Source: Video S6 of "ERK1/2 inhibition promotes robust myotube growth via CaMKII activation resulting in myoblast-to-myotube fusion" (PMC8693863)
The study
The authors culture primary myoblasts (muscle precursor cells) from mouse leg muscle, treat them with drugs that block particular signalling proteins, and follow how they differentiate and fuse into multinucleated myotubes. ERKi is an inhibitor of the kinases ERK1/2 (SCH772984, 1 µM in the methods); CaMKIIi is an inhibitor of the calcium-dependent kinase CaMKII (KN93, 5 µM in the methods).

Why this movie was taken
It compares live cells given ERKi alone (left panel) with cells given ERKi and CaMKIIi together (right panel). The cells carry two genetic reporters: nTnG marks nuclei (cyan) and LifeAct-GFP marks actin (magenta in the frames; the caption calls it a heatmap). 40× objective, one frame every 5 min. Imaging began 8 h after treatment; the printed clock (hh:mm) starts at 00:00 and runs to 15:00, so it appears to count from the start of imaging. Scale bar 10 µm.

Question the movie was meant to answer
How do cell movement, actin protrusions and the formation of multinucleated cells compare between the two treatments?

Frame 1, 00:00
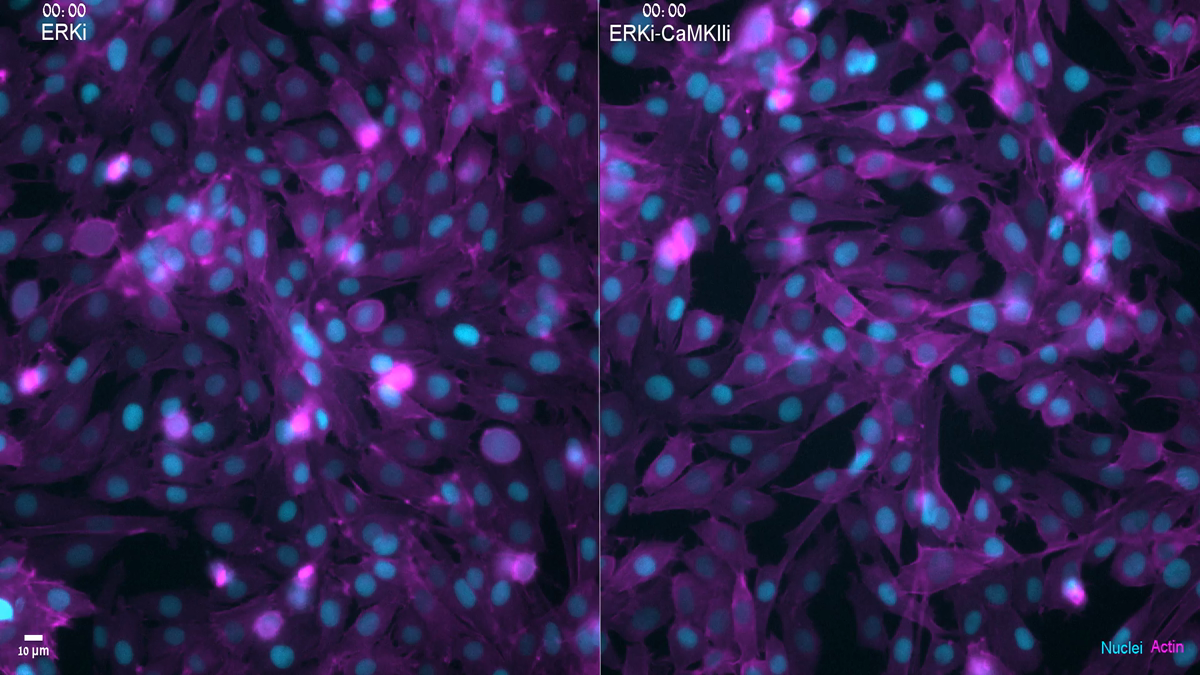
These are primary mouse myoblasts, mononucleated muscle precursors that normally leave the cell cycle, switch on muscle genes, migrate and align, then merge membranes into multinucleated myotubes. In other myoblast work, growth-factor signalling through ERK1/2 keeps the cells proliferating and holds back differentiation, so ERKi should push them toward muscle. Fusion also needs actin: protrusions bring cells into contact and actin-driven force helps press membranes together. CaMKII responds to calcium, and adding its inhibitor asks whether cells released from ERK signalling still need it to move, make contact or fuse.

Eight hours into treatment, both cultures still seem to consist mainly of single cells. Most nuclei sit in their own spindle-shaped or polygonal cell, and LifeAct-GFP outlines thin processes and spiky edges touching neighbours, so the motile machinery is present in both. With ERKi alone, one actin-rich group holds many closely packed nuclei, but piled-up cells would look the same in this view, so I would not call it a myotube yet. The doubly inhibited cells also crowd along actin-rich strands, with somewhat larger cell-free gaps between them. The compact, intensely LifeAct-bright cells in both are probably rounded, either dividing or dying. Any treatment difference in fusion has yet to show itself.

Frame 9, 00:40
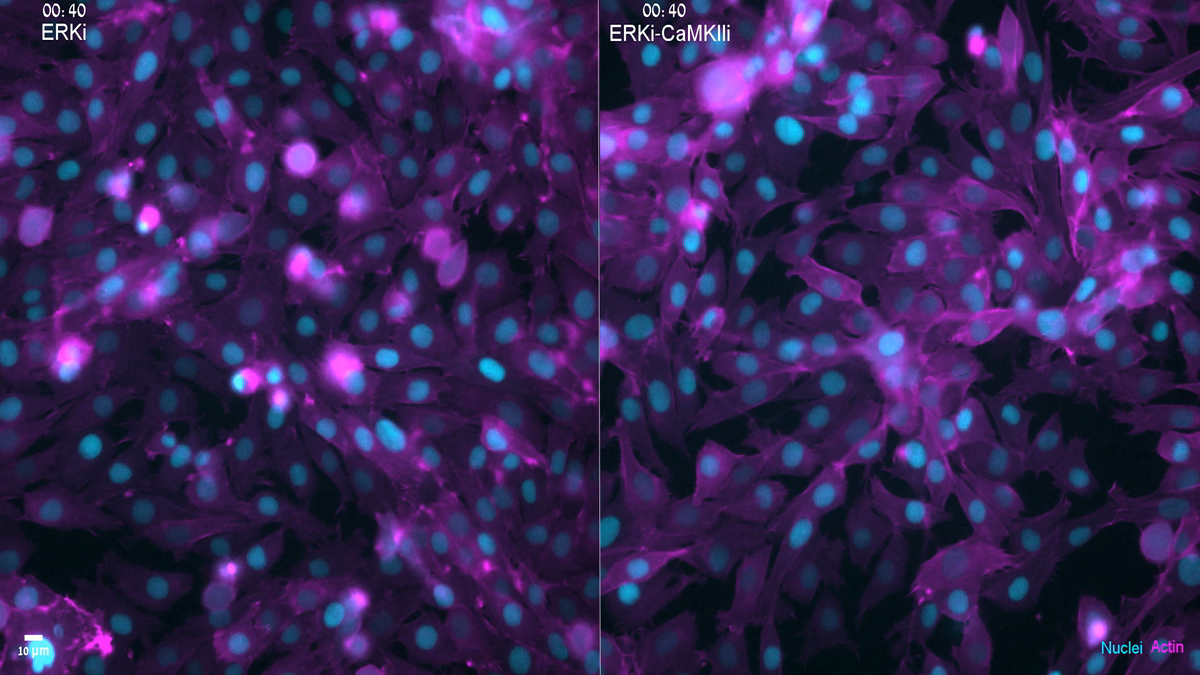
Both cultures are rearranging quickly as separate cells, with no clear fusion yet. With ERKi alone, the crowded group loosens and its nuclei spread apart within 40 minutes, which supports piled-up motile cells over a myotube. A spread cell near that group rounds up within about 10 minutes as its nuclear reporter spills through the cell. This fits entry into mitosis, when the nuclear envelope breaks down. Farther along, another cell with diffuse reporter is replaced by two adjoining cells, probably daughters. If so, some cells still divide more than 8 h into ERK inhibition, perhaps having committed to the cycle earlier. The small, intensely LifeAct-bright cells with compact nuclei could still be dying.

The doubly inhibited cells also move. They partly fill gaps, and several converge on a star-shaped, actin-rich hub where nuclei overlap. CaMKII inhibition has therefore not abolished migration or protrusion, but overlap alone does not show merged cytoplasm.

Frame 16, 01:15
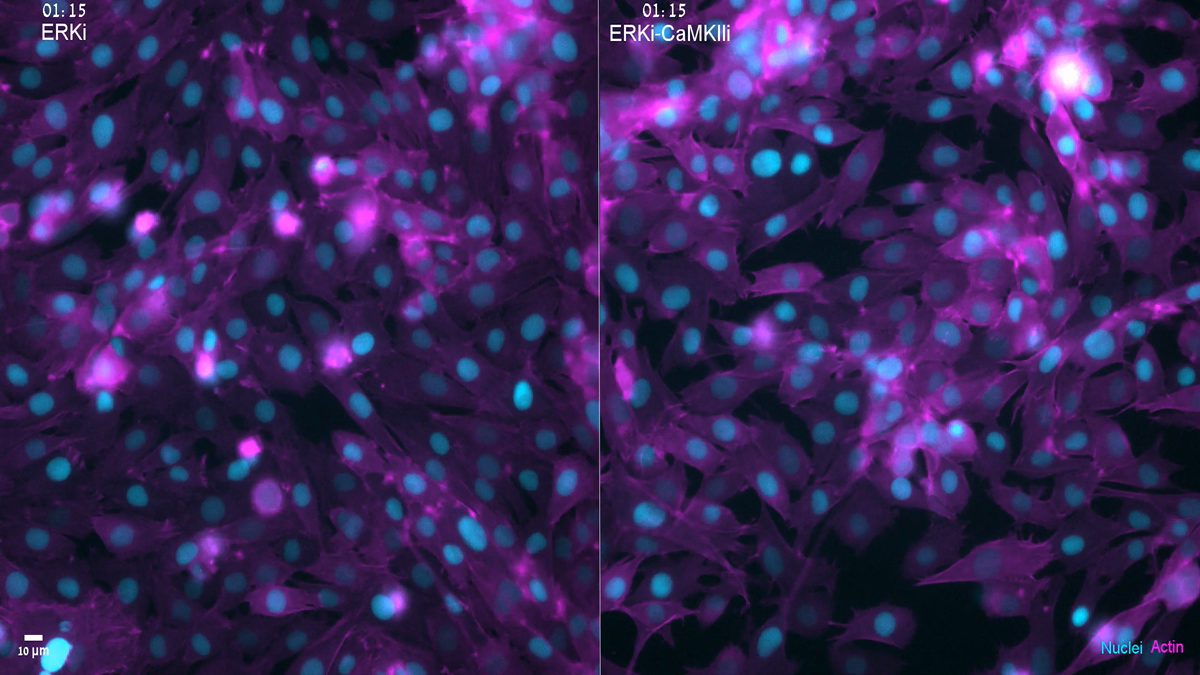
Both cultures remain collections of motile single cells, and I see no convincing fusion. The doubly inhibited cells keep changing partners. The star-shaped hub loses its radiating arms and its nuclei spread into a looser cluster, so it was probably overlapping migrating cells, not a syncytium. Nearby, crowded cells build a LifeAct-bright, ruffled border from about 01:00, showing that CaMKII inhibition still permits local actin assembly. As cells draw into such groups, the open space below the hub widens, whereas ERKi-alone cells spread into one of their earlier gaps and keep a more continuous layer. Starting density could explain that contrast as well as CaMKII.

With ERKi alone, a pair of rounded cells gives way to irregular actin-rich edges, possibly daughters respreading after division. The intensely bright round cell in the double treatment appears within 5 minutes, probably a detached or dying cell that settled there, so its brightness need not mean new actin.

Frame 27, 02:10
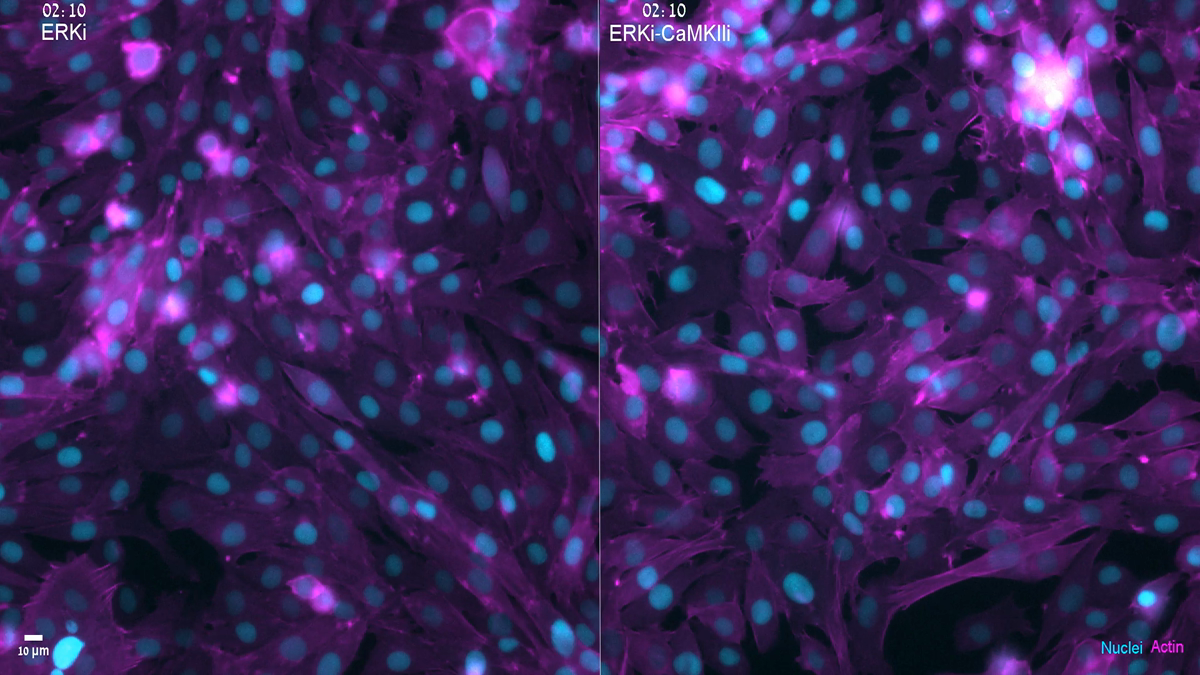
Both cultures are still redistributing as single cells, and the doubly inhibited cells now close gaps nearly as well as those with ERKi alone. Their crowded group loses its ruffled border and disperses, while cells fan out into the upper opening, so the earlier density contrast weakens. Two neighbouring bright nuclei drift well apart, which shows that they sit in separate cells. CaMKII inhibition thus leaves spreading and crawling largely intact; any block is more likely to lie later, at stable adhesion or membrane merger, though this is a guess.

The bright LifeAct focus has broadened into several glowing, out-of-focus lobes, with flat, spiky-edged cells and their nuclei beneath and around it. A small clump of rounded, loosely attached cells resting on a living layer fits best, since the glow arrived abruptly and sits above the plane of the crawling cells, but piled-up living cells remain possible.

With ERKi alone, many cells lie lengthwise in a diagonal stream, an arrangement that could favour later fusion. Another cell rounds up around 01:50 and is irregular, perhaps two-lobed, by 02:10, probably dividing, although blebbing death remains possible. I see no clear syncytium in either culture.

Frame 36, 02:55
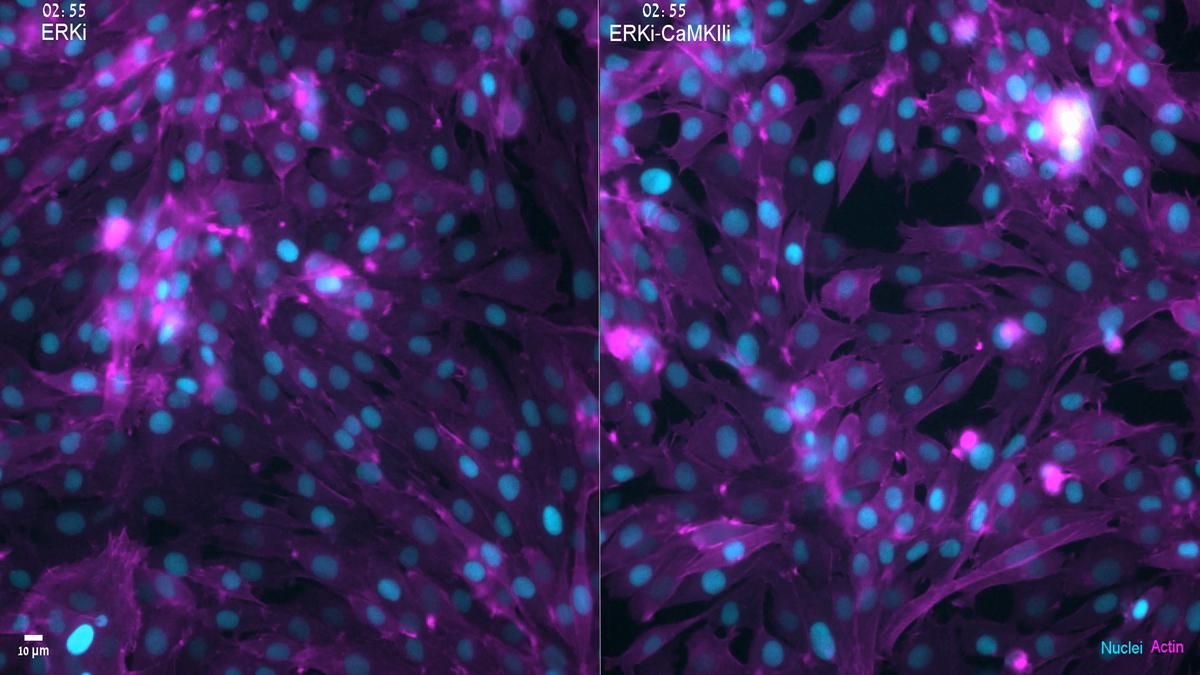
Cells in both cultures are still dividing and trading places, and I see no clear fusion. With ERKi alone, two spindle-shaped cells whose nuclear reporter already fills the cell at 02:10 round up by about 02:20, and each then appears to give two nuclei. Two more cells show diffuse reporter around 02:30. That sequence strengthens the mitosis reading: the envelope breaks down, the cell rounds, then daughters respread. At least one doubly inhibited cell also rounds with diffuse reporter, so mitotic entry is not confined to ERKi alone. These cells probably passed their commitment point before ERK inhibition took full hold, or the block is incomplete.

The doubly inhibited cells open a large new gap as tapered cells pull away, so my 02:10 remark that they close gaps nearly as well was premature, although the lower gap shrinks. Two bright nuclei come side by side around 02:25, then travel apart, showing contact without merger. Below them, cells converge into an actin-rich strand with overlapping nuclei, probably another transient pile-up. The ERKi-alone stream stays aligned.

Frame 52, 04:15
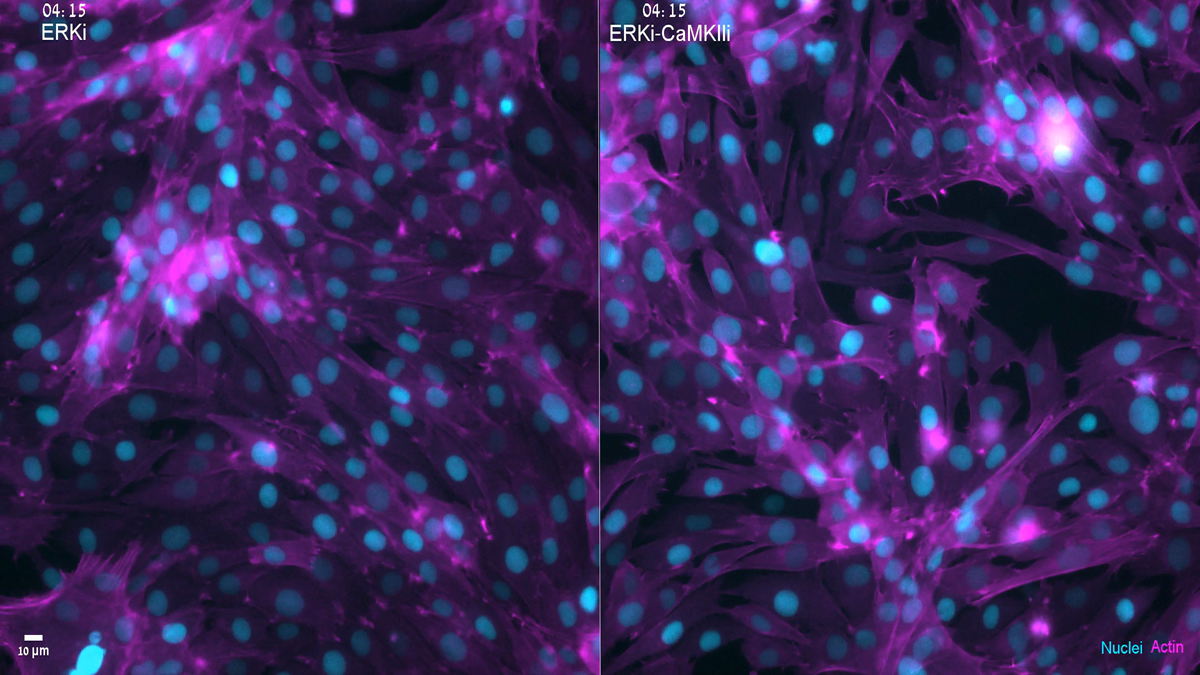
Cells in both cultures are gathering into denser groups, still without convincing fusion. With ERKi alone, the loosened group draws together from about 03:35 into a compact, LifeAct-rich arch, while the stream above it brightens too. Tighter adhesion and contraction could be pulling these cells together, bringing membranes close enough to fuse later, but stacked cells also add their signals.

The doubly inhibited cells converge on a hub with radiating, actin-rich processes. Their strand has reorganised rather than dispersed, so "transient pile-up" at 02:55 was too dismissive. Convergence and contact therefore survive CaMKII inhibition. The upper gap widens toward one side, edged by spiky protrusions, while cells crawl into its lower arm.

Division continues in both cultures. With ERKi alone, a cell beside the large ruffled cell shows diffuse nuclear reporter at 03:00, rounds by 03:10, is two-lobed by 03:20 and gives two respreading daughters with re-formed nuclei by about 03:30. Beside the gap, a doubly inhibited cell rounds with a bright actin cortex and diffuse nuclear reporter at 03:50, becomes two-lobed by 04:00 and is respreading by 04:15. Both sequences are very probably mitosis followed by cytokinesis, so more than 11 h into treatment neither inhibitor has fully stopped division.

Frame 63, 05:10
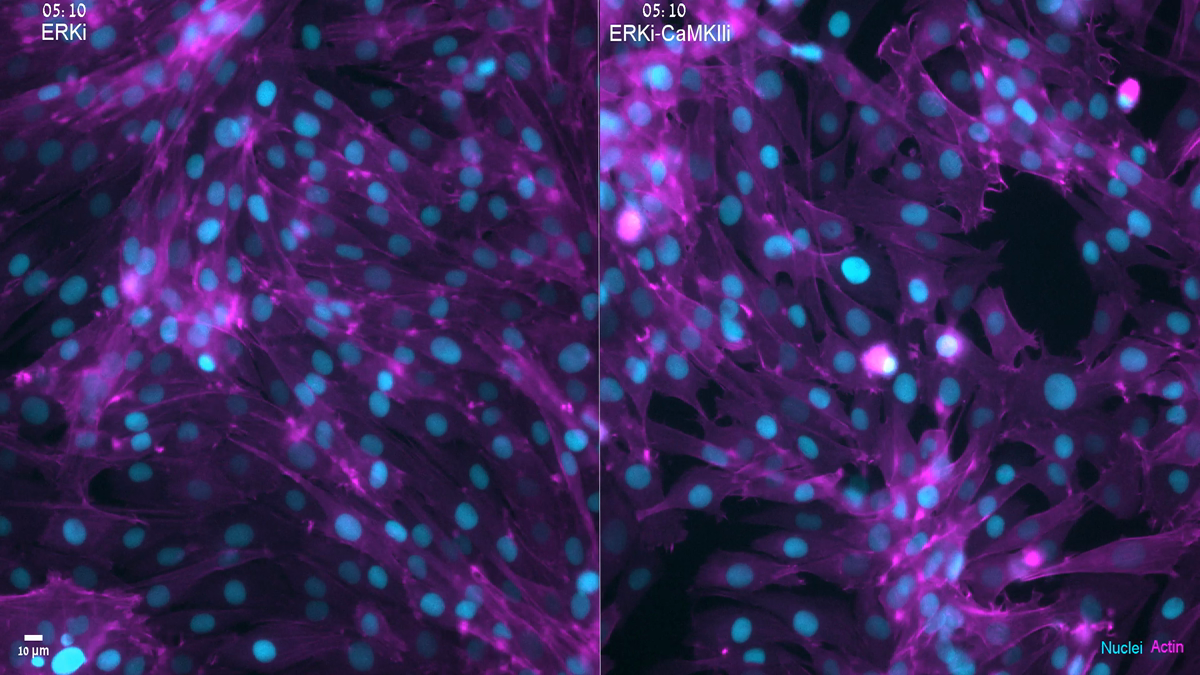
The doubly inhibited cells keep crawling, so CaMKII inhibition has not stopped motility. Cells edged with spiky protrusions close the narrow arm of the upper gap, leaving a compact oval, while the star-shaped hub draws into a thicker, actin-rich bundle. A gap opens beside it, probably because its cells pulled inward. Two bright nuclei come side by side near 04:50, then separate again, so I still see contact without fusion.

The glowing mound vanishes between 04:35 and 04:40, just as a rounded, LifeAct-bright body with a compact nucleus appears elsewhere, and flat cells with intact nuclei remain beneath the old site. Having arrived and left within one 5 min interval each time, it was probably loose, perhaps dying, cells resting on others, though I cannot prove that the new body came from it. Other rounded cells present by 05:10 could be mitotic or dying.

With ERKi alone, the compact arch relaxes into elongated, more aligned cells, so its tightening was reversible, not a committed step toward fusion.

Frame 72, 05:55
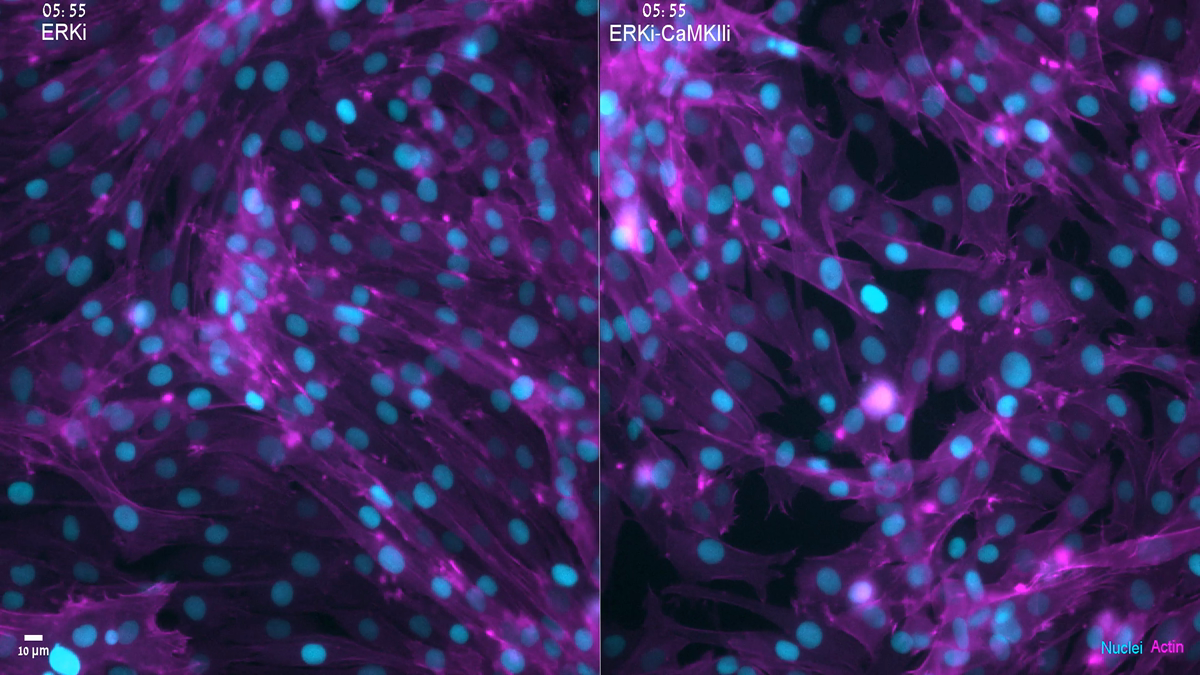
The doubly inhibited cells keep crawling and exchanging neighbours without settling into stable groups. Cells bordering the oval gap spread into it and close it by about 05:50, so CaMKII inhibition still permits directed spreading. As they shift, openings appear farther up and beside the central glowing body. The actin-rich bundle also loosens: its upper nuclei move apart and cells pull out of the strand, enlarging the gap next to it. That separation argues that the bundle was adhering single cells, not shared cytoplasm.

With ERKi alone, the cells left by the relaxed arch gather again, packing their nuclei into a narrow, LifeAct-bright column, while neighbours fill the small gap below. Repeated gathering could prolong contact and prepare for fusion, but stacked nuclei do not show it, and I see no clear fusion in either culture.

One rounded, doubly inhibited cell disappears between 05:10 and 05:20, either flattening or drifting away. Its glowing neighbour stays rounded throughout, which fits a loose or dying cell better than ordinary mitosis.

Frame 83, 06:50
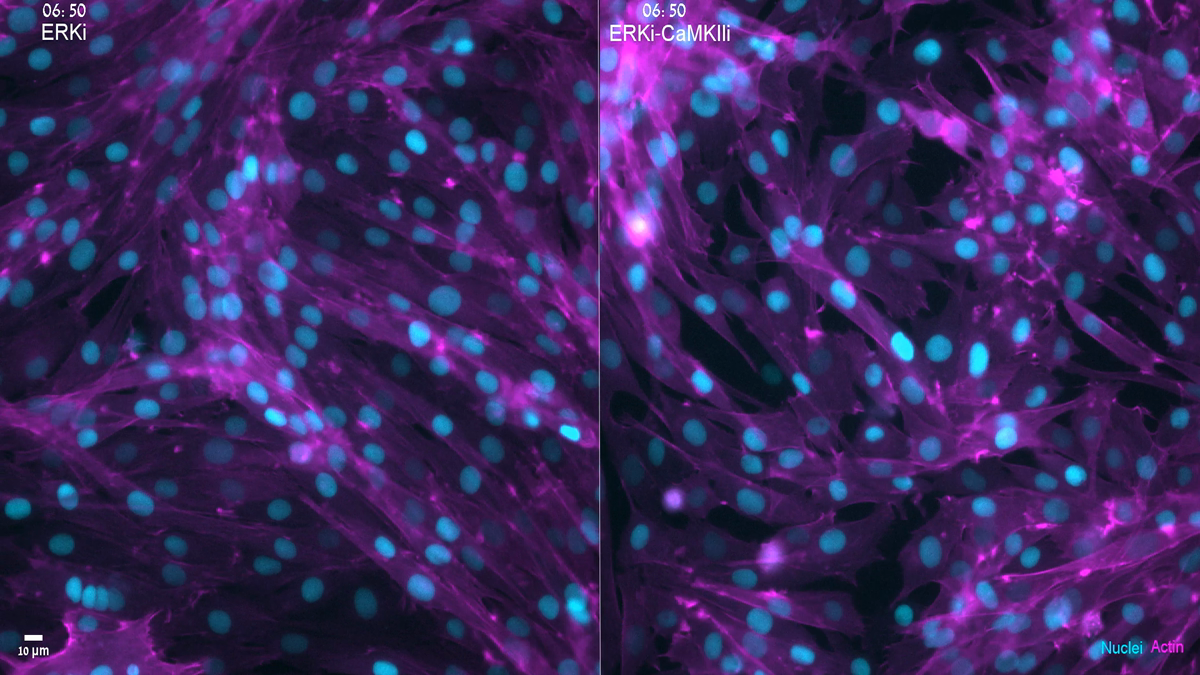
With ERKi alone, the cells now hold a more lasting arrangement: the LifeAct-rich column persists and joins the diagonal stream, with nuclei packed along it. Near the spread, ruffled cell at the lower edge, four nuclei that moved into view from about 06:25 form a tight row by 06:50. This is the best candidate yet for a small multinucleated cell, but aligned neighbours could look the same without visible boundaries. The trailing nucleus also carries roughly twice the reporter signal of the leading one, so if these nuclei do share cytoplasm, they probably joined only recently.

The doubly inhibited cells still remodel quickly. They spread across the large lower gap by about 06:20, then a ragged opening forms beside it as neighbours withdraw. The brightest nucleus and a dimmer one travel in tandem, but drift apart; their unequal reporter also argues against long-shared cytoplasm, where nuclear proteins usually even out. At the upper gap, a LifeAct-bright cell with diffuse nuclear reporter contracts by 06:40 and looks two-lobed by 06:50, probably another division.

The central glowing body vanishes between 06:00 and 06:05 while flat cells remain, consistent with a loosely attached cell washing away.

